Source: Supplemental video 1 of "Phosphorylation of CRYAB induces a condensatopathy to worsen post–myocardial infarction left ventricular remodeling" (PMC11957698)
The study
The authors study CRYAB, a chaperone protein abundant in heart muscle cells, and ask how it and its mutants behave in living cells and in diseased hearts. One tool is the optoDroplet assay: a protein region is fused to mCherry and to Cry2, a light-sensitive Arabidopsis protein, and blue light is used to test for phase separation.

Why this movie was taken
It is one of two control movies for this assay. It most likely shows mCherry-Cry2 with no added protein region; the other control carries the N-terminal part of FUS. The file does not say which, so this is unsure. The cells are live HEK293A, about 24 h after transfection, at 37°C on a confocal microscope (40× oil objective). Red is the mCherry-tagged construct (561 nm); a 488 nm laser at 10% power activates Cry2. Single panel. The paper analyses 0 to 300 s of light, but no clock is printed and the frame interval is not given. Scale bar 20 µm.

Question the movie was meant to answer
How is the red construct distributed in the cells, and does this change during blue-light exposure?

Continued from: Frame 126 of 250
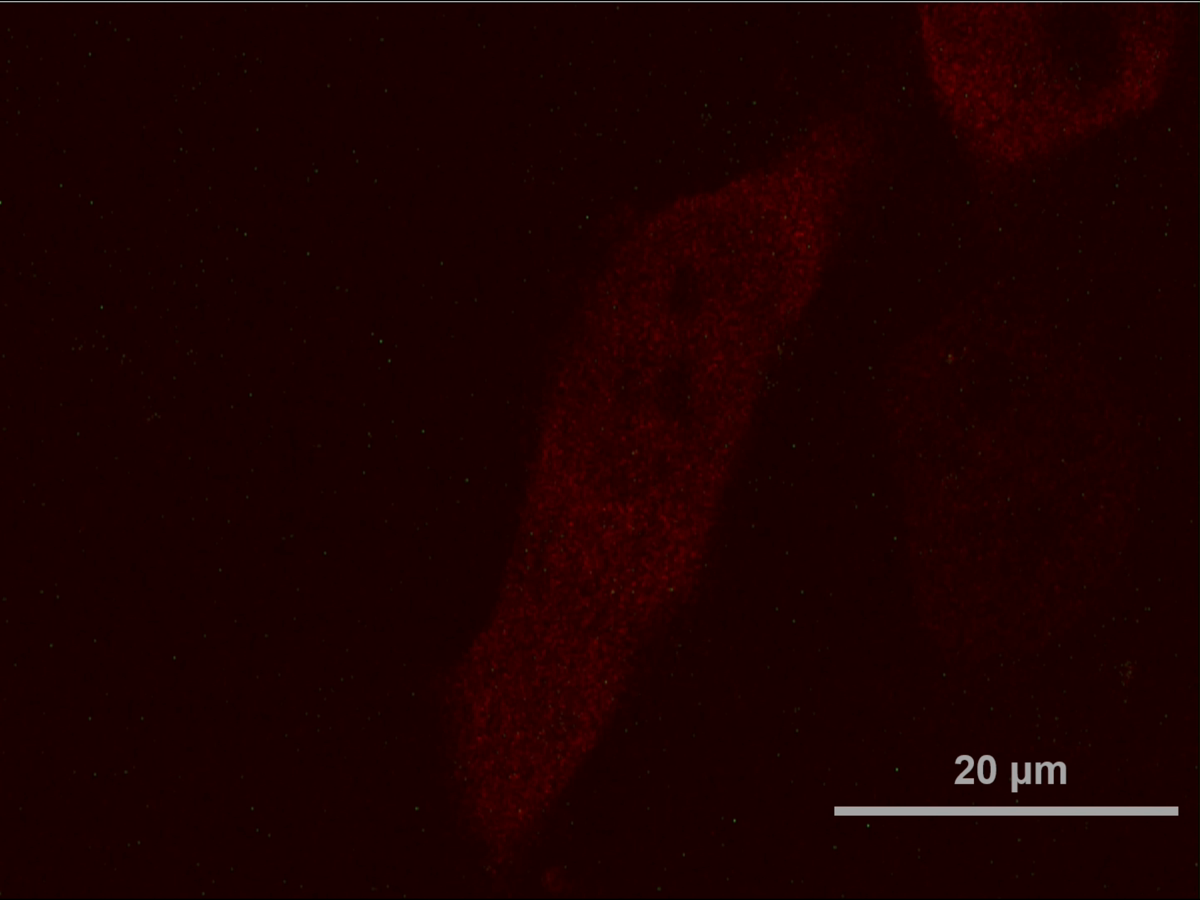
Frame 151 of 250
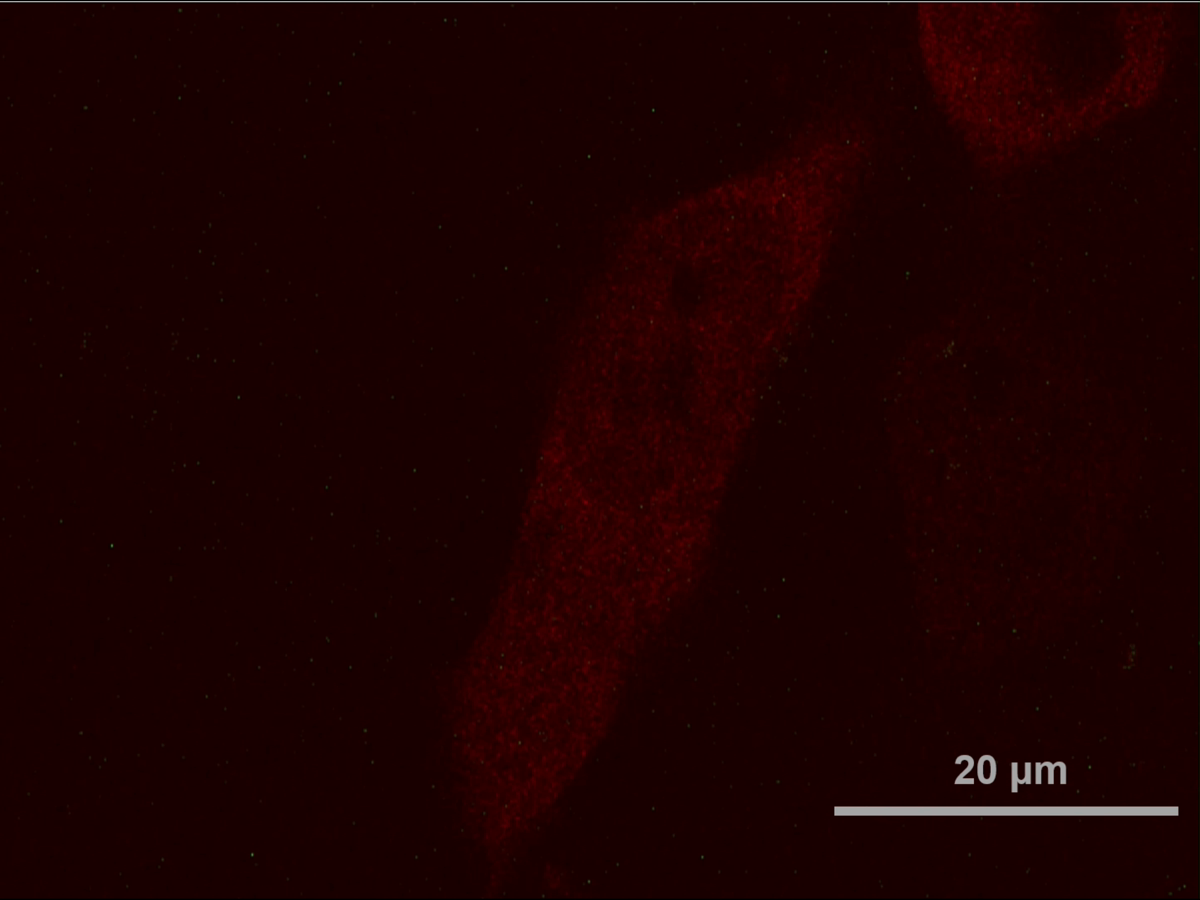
The construct stays soluble, and no mCherry spot persists and grows in any of the three cells. Continued absence of foci this far into the movie fits Cry2 without a strong self-associating partner, although protein level may also be below threshold. The bright neighbour does not settle this: it carries only about a tenth more construct than the central cell on average, so its diffuse cytoplasm is weak evidence that concentration is not limiting.

The central nucleus again shows less mCherry than the cytoplasm around its upper end and below its lower border, and its three larger nucleolus-like patches keep excluding the protein to the same degree. Neither the central cell nor the bright neighbour is dimmer at the end, and the neighbour's lower cytoplasm is if anything slightly brighter, so bleaching is not evident and nothing is being withdrawn from the soluble pool.

The dim neighbour's lower granule has moved almost another micrometre in the same direction and stopped, nearly 2 µm from where it began. It neither grows nor gains mCherry, so it behaves as a transported or dragged vesicle and not as a condensate.

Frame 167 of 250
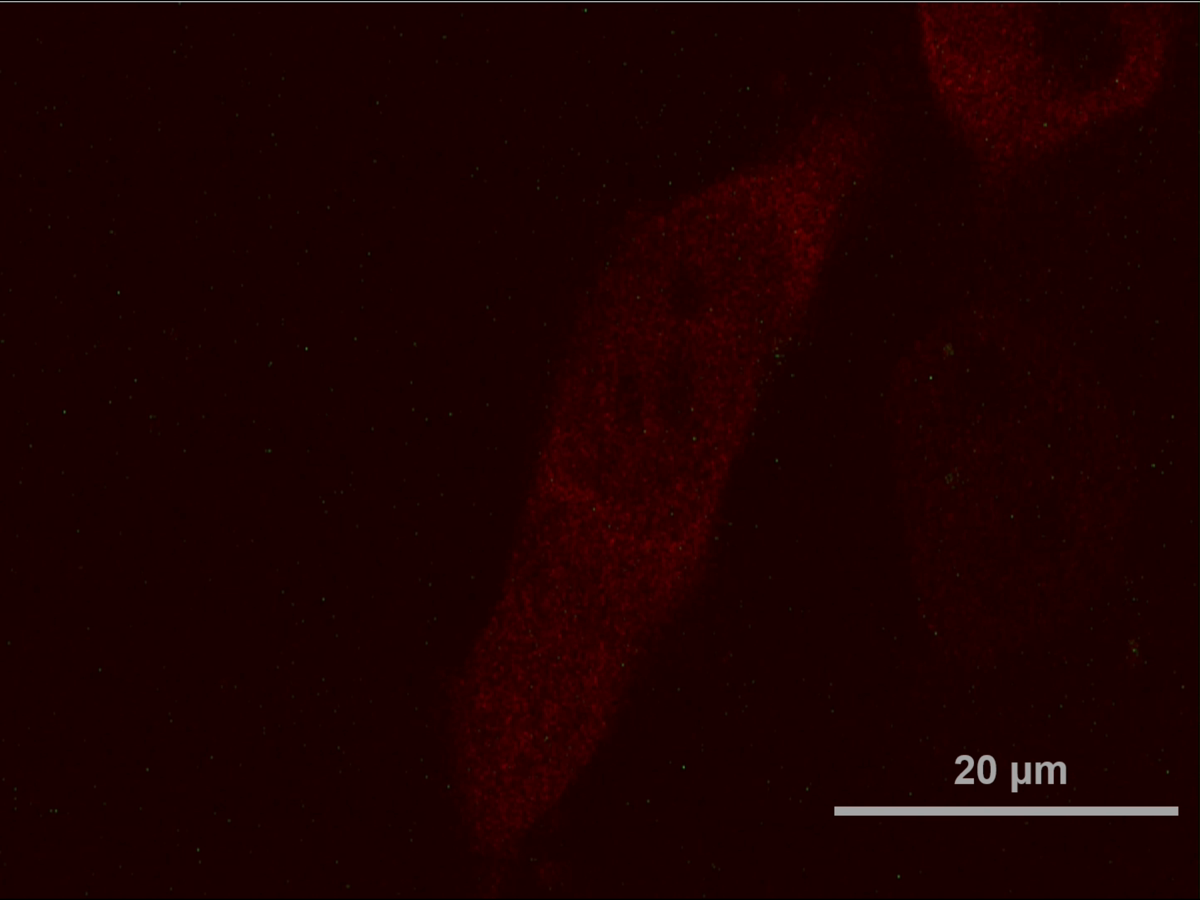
The construct remains soluble, and no mCherry focus persists and grows in any of the three cells. The closest thing to a local accumulation is a short bright band along the lower border of the central cell's nucleus, visible mid-interval and again at the end. It is elongated and follows the nuclear edge, so it is more likely construct-rich cytoplasm beside the nucleus than a Cry2 condensate, which should round up and last.

The cytoplasm capping the nucleus's upper end is now clearly brighter: it carries about 1.6 times the nuclear level, against about 1.3 times at the start. The nucleus has meanwhile slid a little more than half a micrometre away from that end, leaving a thicker wedge of cytoplasm there. The nuclear level itself has not fallen, so the growing contrast reflects cell shape and nuclear position and not export. The nucleolus-like patches keep their contrast; image-to-image differences in the lower pair are within noise. No bleaching or drawdown of the soluble pool is evident.

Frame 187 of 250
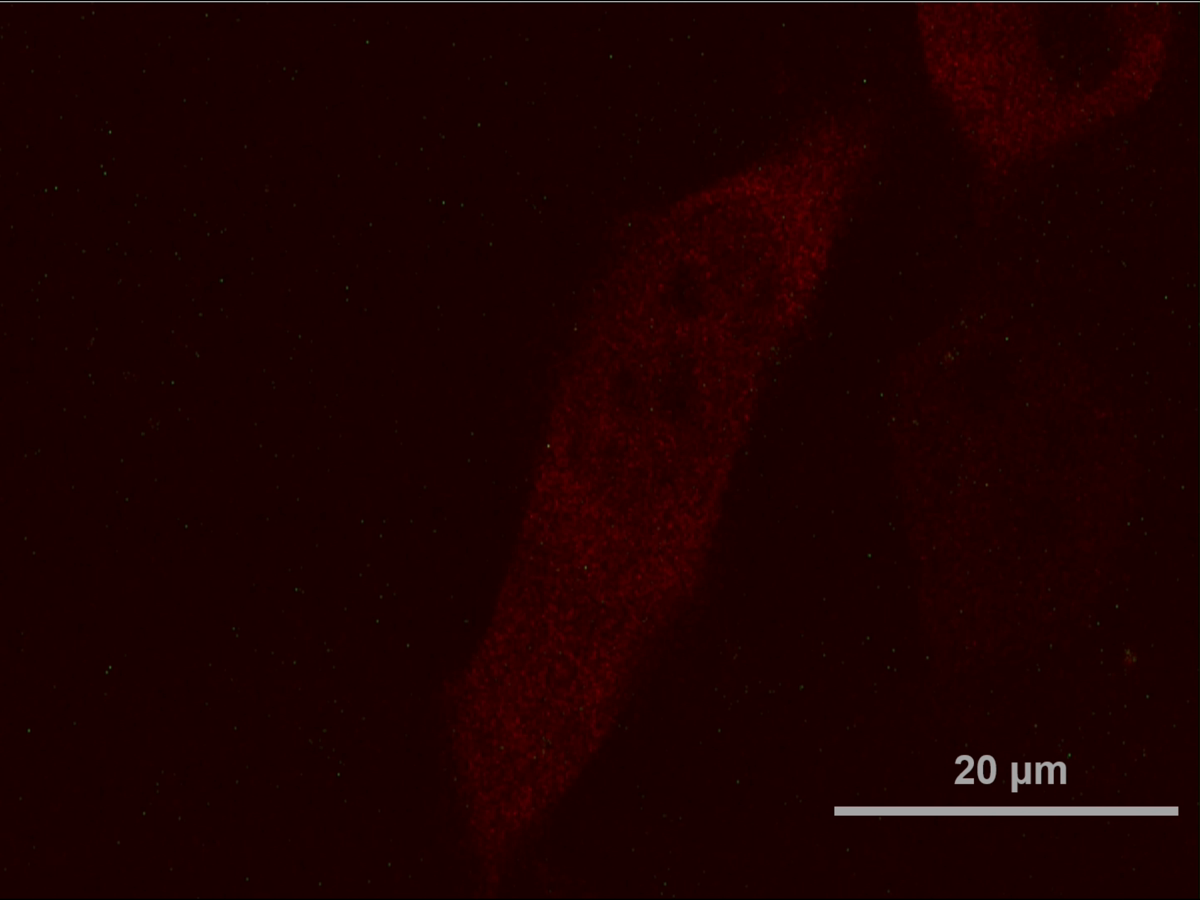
The construct stays soluble, with no mCherry focus that persists and grows in any cell. The bright band along the lower border of the central cell's nucleus is gone by the next distinct image and leaves no rounded focus, which supports cytoplasm beside the nucleus rather than a Cry2 condensate.

Brighter cytoplasm still arcs over the upper end of the nucleus, now at about 1.7 times the nuclear level, and the nuclear level is steady. The nucleolus-like patches change outline from image to image, and a smaller dark patch shows beside the upper one in the last image only. Neither change repeats, so nucleolar remodelling is not indicated.

The lasting change is in the dim neighbour. A round spot about 1.5 µm across, from which the construct is excluded, appears early in the interval and stays, on the opposite side of the cell from its nucleolus-like patches. It resembles the larger round dark area near the cell's upper end and is probably a vacuole that swelled or moved into the optical section. Partial nuclear exclusion persists in the central cell, without loss of diffuse mCherry.

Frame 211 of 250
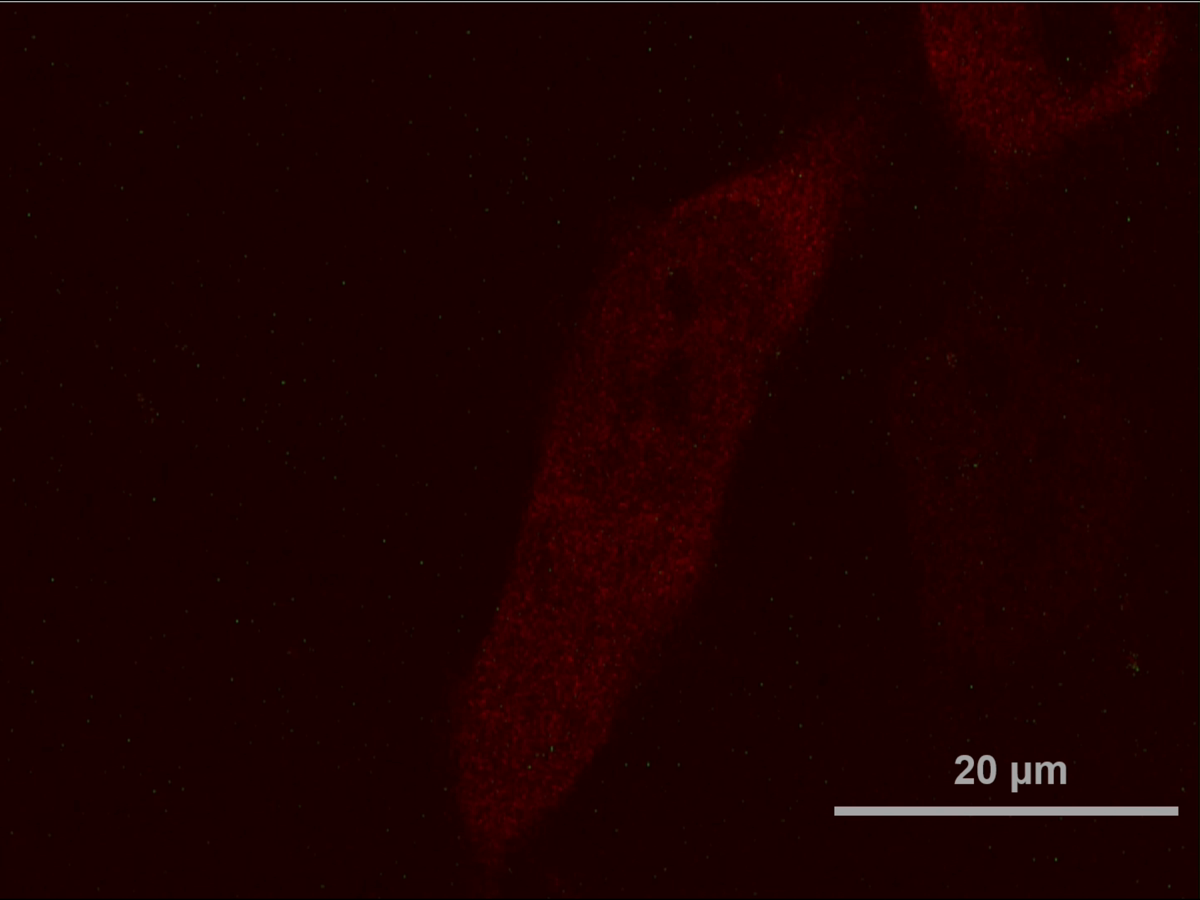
The construct stays soluble late into the movie, and no mCherry focus persists and grows in any of the three cells. A thin bright band again crosses the lower border of the central cell's nucleus at the end. Its return at about the same place, without rounding up or enlarging, supports construct-rich cytoplasm pressed against the nucleus over a Cry2 condensate, though noise along the scan lines could sharpen it.

The cytoplasmic cap over the nucleus stays bright, at about 1.75 times the nuclear level, while the nuclear level holds, so partial exclusion continues without export. The upper nucleolus-like patch and the lower pair all remain; the left member of the pair has the least contrast and is easily lost in noise. The smaller dark patch I noted beside the upper one has not lasted, so it was probably not a separate nucleolus.

The bright neighbour is slowly changing shape. Its right edge has drawn in by about 0.7 µm since the start, and the lower edge of its dark area has risen by about 1 µm. This is real cell movement, modest and steady. Diffuse mCherry shows no drawdown.

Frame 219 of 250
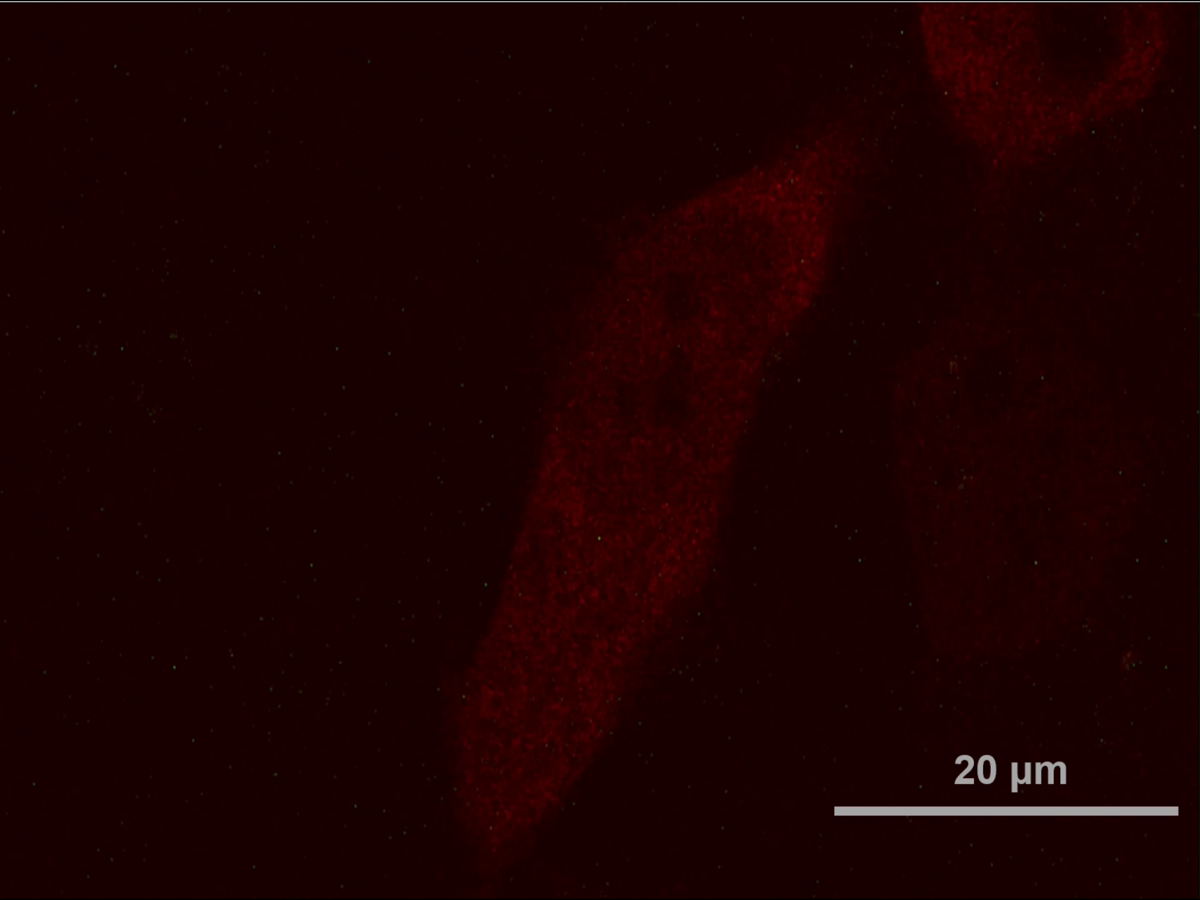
The construct stays soluble, with no mCherry focus that persists and grows in any of the three cells. The thin band along the lower border of the central cell's nucleus holds through the first part of the interval, while one acquired image is repeated, and is gone in the next. In the last image a short brighter patch lies at the left end of the same border. It is irregular, appears in this single image and sits where cytoplasm meets the nucleus and cell edge, so I would not call it a condensate unless it persists.

The cytoplasmic cap over the nucleus stays as bright as before relative to the nucleus, about 1.8 times. The lower pair of nucleolus-like patches shows well in the last image, including the left member, which has been present all along at low contrast. The nucleus therefore neither gains nor loses construct visibly, and the differences between these images fit noise at low signal. Diffuse mCherry shows no drawdown.

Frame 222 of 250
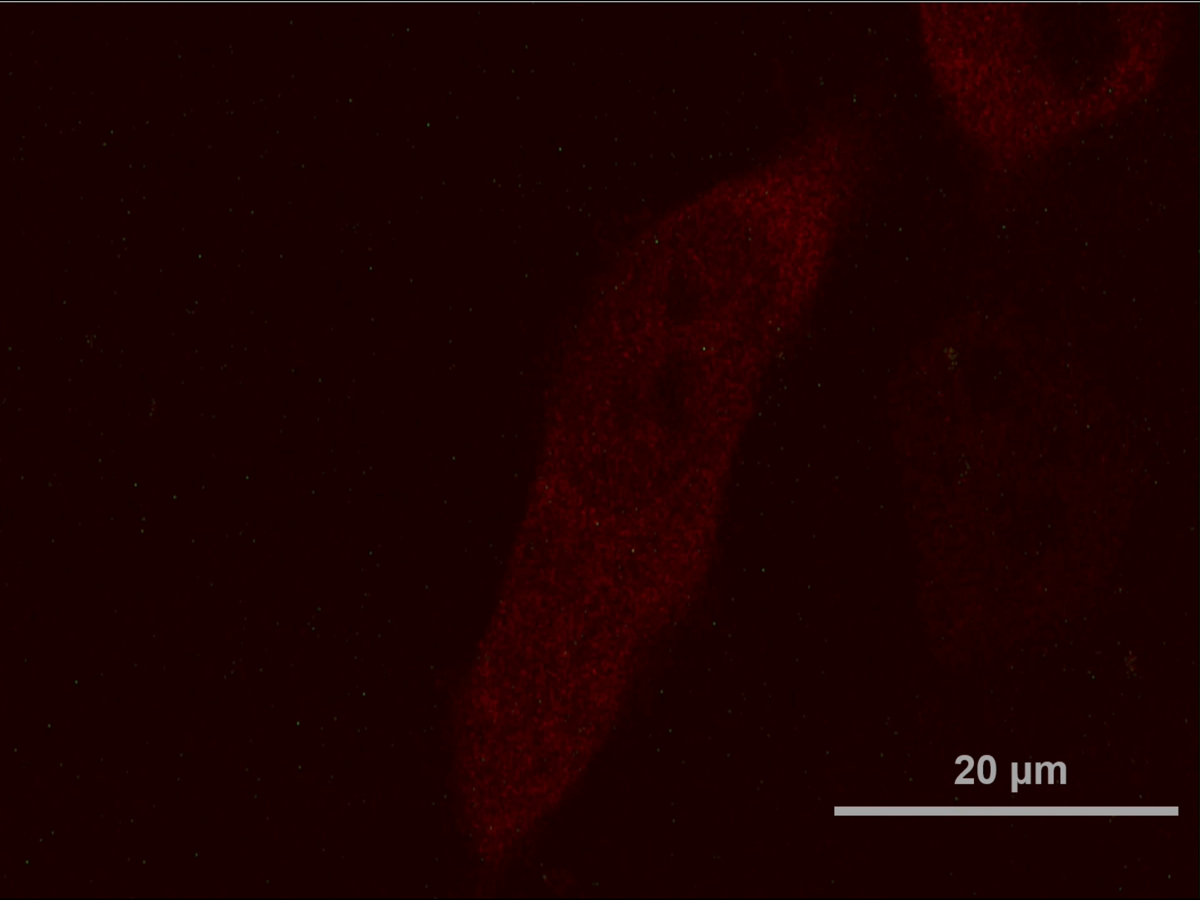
The construct stays soluble. Only the last of these frames is a new acquired image, and in it the brighter mCherry points near the central cell's upper end are gone, as is the compact bright patch at the left end of the nucleus's lower border. They were noise or very transient rather than growing Cry2 condensates.

In the same image the curved lower edge of the central nucleus is easier to follow, with weaker nuclear mCherry inside it and brighter cytoplasm outside, and the left member of the lower nucleolus-like pair is less distinct. Nuclear and cytoplasmic levels are the same as in the image before, so one image's difference in clarity fits noise better than nuclear export or a change in the nucleolus. Partial nuclear exclusion continues, and diffuse mCherry shows no drawdown.

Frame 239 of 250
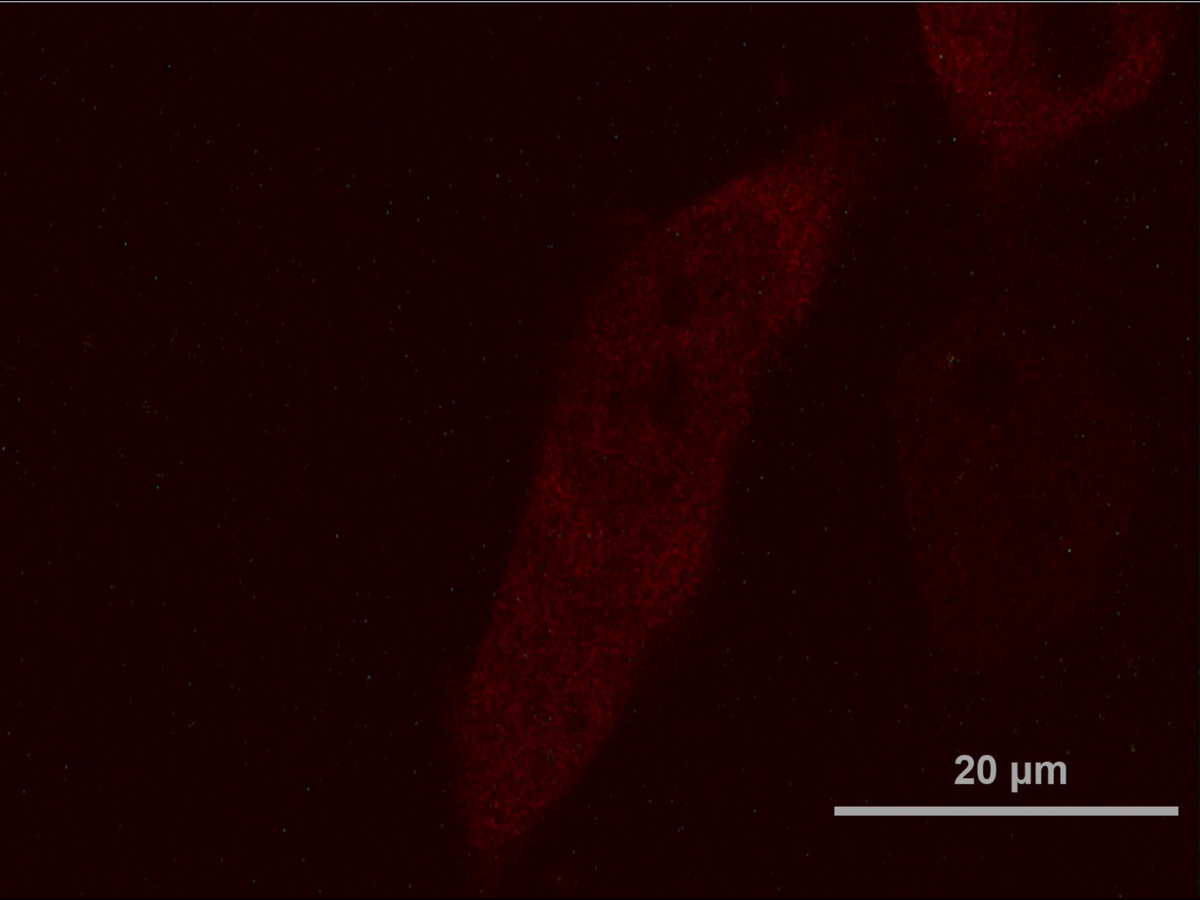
The construct stays soluble near the end of the movie, with no mCherry focus that persists and grows in any of the three cells. Brighter cytoplasm again edges the lower border of the central cell's nucleus in some images. It never rounds up, which fits cytoplasm beside the nucleus better than a Cry2 condensate.

The lower pair of nucleolus-like patches still excludes the construct, and the left member remains the fainter one. The cell continues to reshape slowly around its nucleus. Since the start, the upper left shoulder has drawn in by about 1 µm and the nucleoli have slid about 1 µm toward the tail, so the cytoplasm that caps the nucleus's upper end now forms a broad, bright wedge. Nuclei commonly shift as the cytoskeleton remodels in attached cells; what drives it here is not shown.

The nuclear mCherry level has stayed constant throughout, so the stronger contrast at the upper end is not export. Diffuse mCherry shows no drawdown, and any Cry2 oligomers probably remain too small or short-lived to resolve.

